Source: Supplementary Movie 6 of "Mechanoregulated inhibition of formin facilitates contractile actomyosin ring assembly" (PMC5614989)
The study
The authors ask how the actin assembly factor formin Cdc12 and the motor myosin Myo2 work together during cytokinesis in fission yeast (Schizosaccharomyces pombe), using purified proteins, simulations and live cells.

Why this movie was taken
It compares live control cells (left, labelled cdc12) with cells (right, labelled mDia2) whose only Cdc12 is a chimera, in which the actin-assembling FH1FH2 domains are replaced by those of the mammalian formin mDia2; the N- and C-terminal parts of Cdc12 are kept. All cells express Rlc1-3GFP, a tagged myosin regulatory light chain that marks cytokinesis nodes (membrane-bound protein assemblies) and the contractile ring. The display appears inverted, so darker means more signal. Each panel is a field of many cells, filmed by spinning disk confocal; Z-stacks of four slices 0.5 µm apart were taken every 15 s. The clock (min:s) runs from 00:00, the start of imaging, to 24:45. Scale bar 5 µm.

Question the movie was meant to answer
Does replacing these formin domains change where, how and when the Rlc1 signal organises in dividing cells, compared with control cells?

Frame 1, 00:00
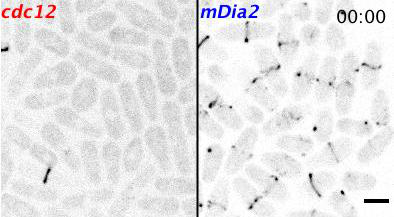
Fission yeast divide by pinching at mid-cell with a contractile actomyosin ring. In wild-type cells, earlier work shows that Mid1 anchors a band of membrane nodes carrying Myo2 and Cdc12. Cdc12 assembles actin filaments from profilin-bound actin, and Myo2 on neighbouring nodes captures and pulls them, in repeated transient connections that condense the band into a ring. Condensation therefore needs filament growth and myosin pulling to be balanced. The chimera tests this: Cdc12's ends, which help localise and regulate it, are kept, while mDia2 domains build the actin, probably with different elongation or a different response to pulling.

Most control cells are in interphase, with Rlc1, and so presumably Myo2, diffuse in the cytoplasm; one whole ring, seen edge-on as a compact, even bar, spans its cell, and part of another lies at the field's edge. Far more chimera cells already hold assembled Rlc1, but it is uneven: bent or slanting strands studded with clumps, loose patches, and single dense spots, alongside a few straighter bars. Myosin is thus being recruited but often poorly organised. So many cells caught in cytokinesis suggests that division is slow or stalls, though one time point cannot show this, and some spots may be late, constricted rings or off-plane fragments.

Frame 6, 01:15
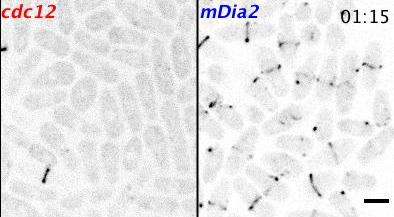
Myosin in the chimera cells is being pulled about without yet drawing into even rings. In one cell near the centre of the field, a dense Rlc1 clump travels steadily along the cell side, about 1.5 µm in 75 s, or some 20 nm/s. That is similar to the speed at which nodes are pulled together in wild-type cells, so mDia2-built filaments probably still give Myo2 something to pull on. The movement follows the cell's long axis and leaves the attached strand faint and arched. In a cell near the bottom, two neighbouring clumps become less distinct as their slanting strand grows more continuous. The loose patch in another cell also rearranges but stays open.

Most dense spots and bars hold position, so either these structures are stable or their turnover is too slow to see here. The control ring keeps its length, and no new control band appears; over so short an interval, this cannot separate normal ring maturation from the suspected chimera delay.

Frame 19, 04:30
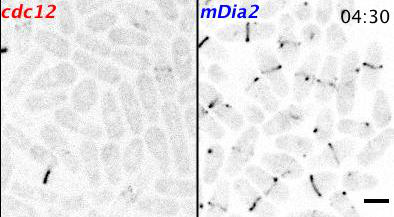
At least four control cells are starting cytokinesis while the chimera cells continue to rearrange existing material. In the upper right control cell, Rlc1 gathers from the cytoplasm into faint mid-cell nodes by about 03:00, then into a beaded line by 04:30 with loose nodes still beside it. A lower cell's nodes appeared slightly earlier but remain scattered, and two other upper cells collect faint patches by about 03:45. The narrowing fits capture-and-pull condensation, although actin is not seen. The older control ring shortens slightly, to about 3.2 µm, so constriction has probably begun.

In the chimera, the clump beside the arched strand first stays away from it. Between 02:15 and 03:00 it moves about 2 µm inward to join the strand, roughly 45 nm/s, then slows. This abrupt reversal suggests that it was reeled in along a newly made or tightened actin connection, or recoiled when an opposing one broke. Elsewhere, a loose patch shrinks to a short streak without spanning its cell. Pulling therefore works, but often gathers clumps and fragments rather than spreading myosin evenly. A curved lower bar shortens from about 5.2 to 4.9 µm, perhaps an assembled ring beginning to constrict.

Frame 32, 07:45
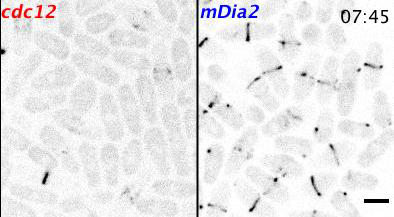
Control cells are gathering nodes into clusters on opposite sides of the cell, before linking them. In a mid-field cell, faint Rlc1 patches appear by about 06:45 and by 07:45 form two clusters facing each other across the cell, the stronger one a streak along one side. The lower cell's scattered nodes likewise collect into two groups by about 07:30. The upper right band, narrow at 04:30, is broad again with denser edges, so condensation is not one-way: nodes may lose connections, or new ones may join. The whole older ring shortens slowly to about 2.9 µm, while the ring at the field's edge becomes a compact dot, consistent with constriction, though it is cut off.

In one upper chimera cell, a clump hanging beside its strand is drawn into line with it, leaving the strand nearly straight but lopsided, so tension can align myosin without evening it out. A neighbouring cell's dense spot becomes part of a longer slanting strand. Elsewhere order is lost: the reeled-in clump drifts back about 1 µm while its link to the far side thins into foci, and the shrunken patch spreads again. Connections probably form and fail without lasting balance. The curved lower bar continues to shorten, to about 4.6 µm, which fits slow constriction.

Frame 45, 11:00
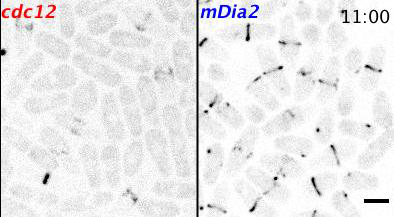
Node clusters now grow denser across the control field, and one pair becomes linked. In the two upper cells with faint patches, Rlc1 builds up on both sides, and the mid-field cell's two facing clusters compact but stay unlinked. In the cell just below it, a second group of foci appears beside an older one by about 10:30. The lower cell's two groups are bridged by about 09:45 and become a beaded, slanting band, while the upper right band stays open. Controls therefore also pass through clumpy states, so disorder alone does not mark the chimera. The older ring shortens to about 2.6 µm and thickens, supporting slow constriction.

In the chimera, the patch that had spread again collapses to a short streak by about 09:30 and stays there, a second round of pulling that still does not span the cell. The clump on the straightened strand spreads along it, making it more even, and the middle of an upright, end-loaded bar fills in slightly. Myosin can thus move toward evenness too, probably as actin links turn over. One spot fades, but its cell outline changes too, so it may have left focus. The curved lower bar shortens further, to about 4.2 µm, while most spots persist.

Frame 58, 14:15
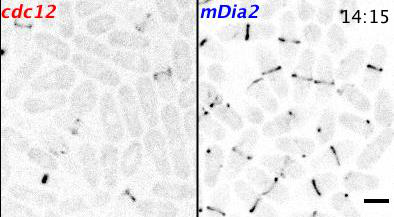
Several chimera structures come into line, and some assembled bars go on constricting. In two neighbouring upper cells, Rlc1 forms straight bars: one loses its splayed end by about 12:30. The other keeps a clump and a separate faint focus until 13:15; by 13:45 the clump lies about 1.5 µm away at the cell side and a strand bridges to the far side. Both cells shift by about 0.5 µm in those 30 s, so a new actin link may have tightened, but cell rolling could also have turned a ring edge-on. Lower down, separated foci become joined by a faint strand. The streak that had collapsed twice shrinks to a compact spot, probably because its myosin has no counter-pull across the cell. Meanwhile the curved bar shortens to about 3.7 µm, and a bar at the left edge becomes a short rod. mDia2-built actin can therefore support alignment and probably constriction, but outcomes differ between cells.

Control nodes condense too: the upper left cell's patches become a thin band across its cell, and the lower slanting band tightens. The mid-field clusters stay apart. The older ring shortens to about 2.2 µm, consistent with continued constriction.

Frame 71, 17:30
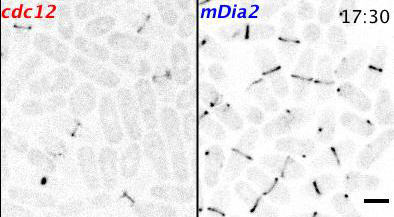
Control cells are now turning clusters of nodes into bands by building links across the cell. In the mid-field cell, the two clusters that had stayed apart are bridged by a thin Rlc1 strand by about 15:15 to 16:00, then the ends compact; the upper right-hand patches also narrow into a line. Actin connections probably formed across the gap, letting Myo2 pull from both sides. Another upper band is thinner centrally but still splayed at one end, so control condensation remains uneven. The older ring shrinks to a short oval, strengthening the case for constriction; the edge dot vanishes as the field shifts sideways, so it may simply have left view.

In the chimera, a strand between two foci gains Rlc1 and becomes a continuous bar, and a loose lower patch draws into an oblique strand. In a cell that has just moved into place, faint foci at the cell end become one dense spot between 14:30 and 15:00. mDia2-built actin thus supports both bridging and collapse. Bars that were already assembled keep constricting: the curved one shortens from about 3.7 to 3.2 µm, one at the upper right from 3.5 to 3.1 µm, and the rod at the left edge closes to a dot by about 17:00.

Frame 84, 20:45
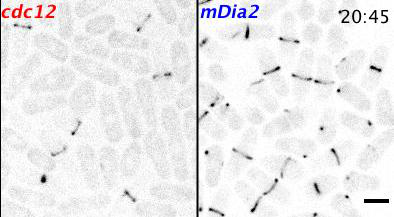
Control cells are finishing node condensation in near synchrony, while chimera bars keep constricting. In the cell just below the mid-field one, scattered Rlc1 foci gain signal and join by about 19:00 to 19:45 into a thin, curved band spanning the cell. In the mid-field cell, the faint bridge fills in until it is continuous with its end clusters. The right-hand band and the splayed lower band also narrow, so loose nodes are probably being captured from the sides and pulled into line. The oldest ring barely changes, at about 1.9 µm.

In the chimera, the curved lower bar shortens from about 3.2 to 2.7 µm and the upper right bar from 3.1 to 2.7 µm. At the left edge, the dot left by a closing bar loosens into faint beads from about 19:00, probably as myosin begins to leave a finished ring, although focus drift in that cell could contribute. The spot formed by the twice-collapsed streak also fades, and a spot at a cell side loosens into a smear, either because actin links failed or because they left focus. Newly aligned bars keep their span and uneven loading. Assembly is thus irregular, but once a full-width bar exists it can apparently constrict steadily.

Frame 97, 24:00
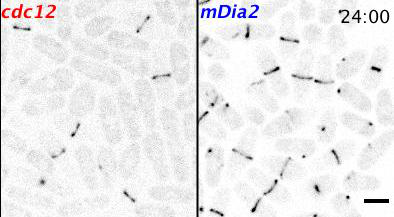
Cells of both strains now show late constriction, while control cells continue to assemble and begin new rings. The oldest control ring closes to a dot by about 22:30, then loses roughly 40% of its Rlc1 signal by 24:00 while a neighbouring band keeps its signal, consistent with myosin leaving at the end of constriction. Younger bands mature: the lower band's splayed end is drawn in by about 22:30, and the three upper bands become thin, straight lines spanning their cells. Stray nodes have probably been pulled into line. The curved band loosens at one end around 22:30, then narrows again, so its links are still turning over. A small focus strengthens in one further cell, and scattered foci appear in another from about 21:45.

In the chimera, the curved lower bar shortens from about 2.7 to 2.1 µm. One end moves in faster than the other, as in the control ring, so this looks like constriction rather than collapse to one side. The upper right bar shortens to about 2.3 µm. The beads left by the closed bar at the left edge fade further. Elsewhere a loose strand tightens and a smear at a cell side compacts into a spot, so clumping and constriction go on side by side.

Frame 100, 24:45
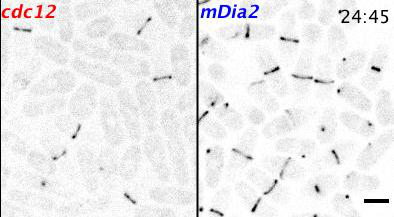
Rlc1 assemblies change little over these last 45 s. The control's closed ring keeps shedding myosin: its dot becomes smaller and loses roughly another quarter of its signal, while the nearby lower band stays as strong, so this is unlikely to be a general loss of focus. In the curved control band, Rlc1 straightens a little and gathers at one end, so node condensation is probably still tightening. The small focus that had built up in another control cell holds at about the same strength, and the scattered foci in a further cell persist.

Chimera clumps and spots hold their positions, and the bars shorten too little to matter in this time. Across the movie, control cells brought scattered nodes together into thin, fairly even bands, and one ring closed. mDia2-built actin also supported pulling and alignment, but often left lopsided bars or isolated clumps. Yet the curved chimera bar shortened steadily from about 5.2 to 2.0 µm, and a bar at the left edge closed to a dot and faded. The chimera therefore seems impaired mainly in gathering nodes evenly, probably because filament growth is not balanced with myosin pulling, though actin itself was not imaged.

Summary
Fission yeast cells gather Myo2-bearing nodes at mid-cell, and myosin pulling on formin-built actin is known to condense them into a ring that then constricts. In control cells, Rlc1 left the cytoplasm for scattered nodes in at least four cells by 04:30. Nodes first collected into clusters on opposite sides of the cell, sometimes reopened, then bridged the gap (09:45 in one cell, about 15:15 to 16:00 in another) and became mostly straight bands by 24:45. An older control ring constricted from about 3.5 µm at the start to a dot by about 22:30, then lost Rlc1.

Chimera cells began with many clumps, bent strands and spots. One clump moved at 20 to 45 nm/s, near the 20 nm/s quoted for wild-type nodes (PMC9467510), so mDia2-built actin probably transmits myosin pull. Several structures aligned by 14:15, while others collapsed into spots. Bars already spanning their cells constricted throughout: a curved lower one shortened steadily from about 5.2 to 2.0 µm, an upper right one from about 4.0 to 2.2 µm, and one at the left edge closed to a dot by about 17:00 and then faded.

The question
The movie answers this partly. Where: both strains organise Rlc1 across the cell, but chimera cells also hold lopsided strands and isolated clumps, some at cell sides or ends (00:00, 04:30). How: control nodes end as thin bands (20:45, 24:45), whereas chimera outcomes range from straight bars to collapsed spots (14:15, 24:45). Transient clumping in controls makes this a difference of degree. When: the chimera's excess of structures at 00:00 suggests prolonged assembly, but few were followed from first nodes, so delay is not measured. Constriction speed looks comparable, though against one fully visible control ring. The descriptions of the paper's bead movies say that Myo2 pulling inhibits Cdc12 while mDia2 stays active under tension, which could explain poor node gathering; without actin imaging, this movie cannot test it.

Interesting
First, several chimera spots last all 25 minutes, whereas the control dot loses more than half its signal within about 4 minutes around closure, and the closed chimera bar at the left edge also fades within minutes. Persistent spots are therefore probably stable myosin clumps rather than finished rings; I am moderately sure. A close-up movie from the same study also shows mDia2 clumps lasting many minutes. Full-depth imaging with actin and membrane markers, plus Rlc1 photobleaching, would test this.

Second, two chimera bars shorten at about 0.09 to 0.14 µm/min in apparent diameter, against about 0.09 for the control ring. The swapped domains may matter more for assembly than constriction. Myp2, which shares Rlc1 and joins only after ring assembly (PMC7710916), might help drive this later step. My confidence is moderate that these are constricting rings, but low for the comparison of rates. End-on ring imaging in many cells, with a septum marker and Myp2 deletion, would test it.

Third, the upper right control band narrows by 04:30, reopens by about 07:45, is still splayed at 14:15 and straightens by 24:45. Condensation may therefore tolerate repeated loss of connections or late node arrival. I am fairly sure of the reversal, less of its cause; tracking single nodes together with actin would separate these explanations.

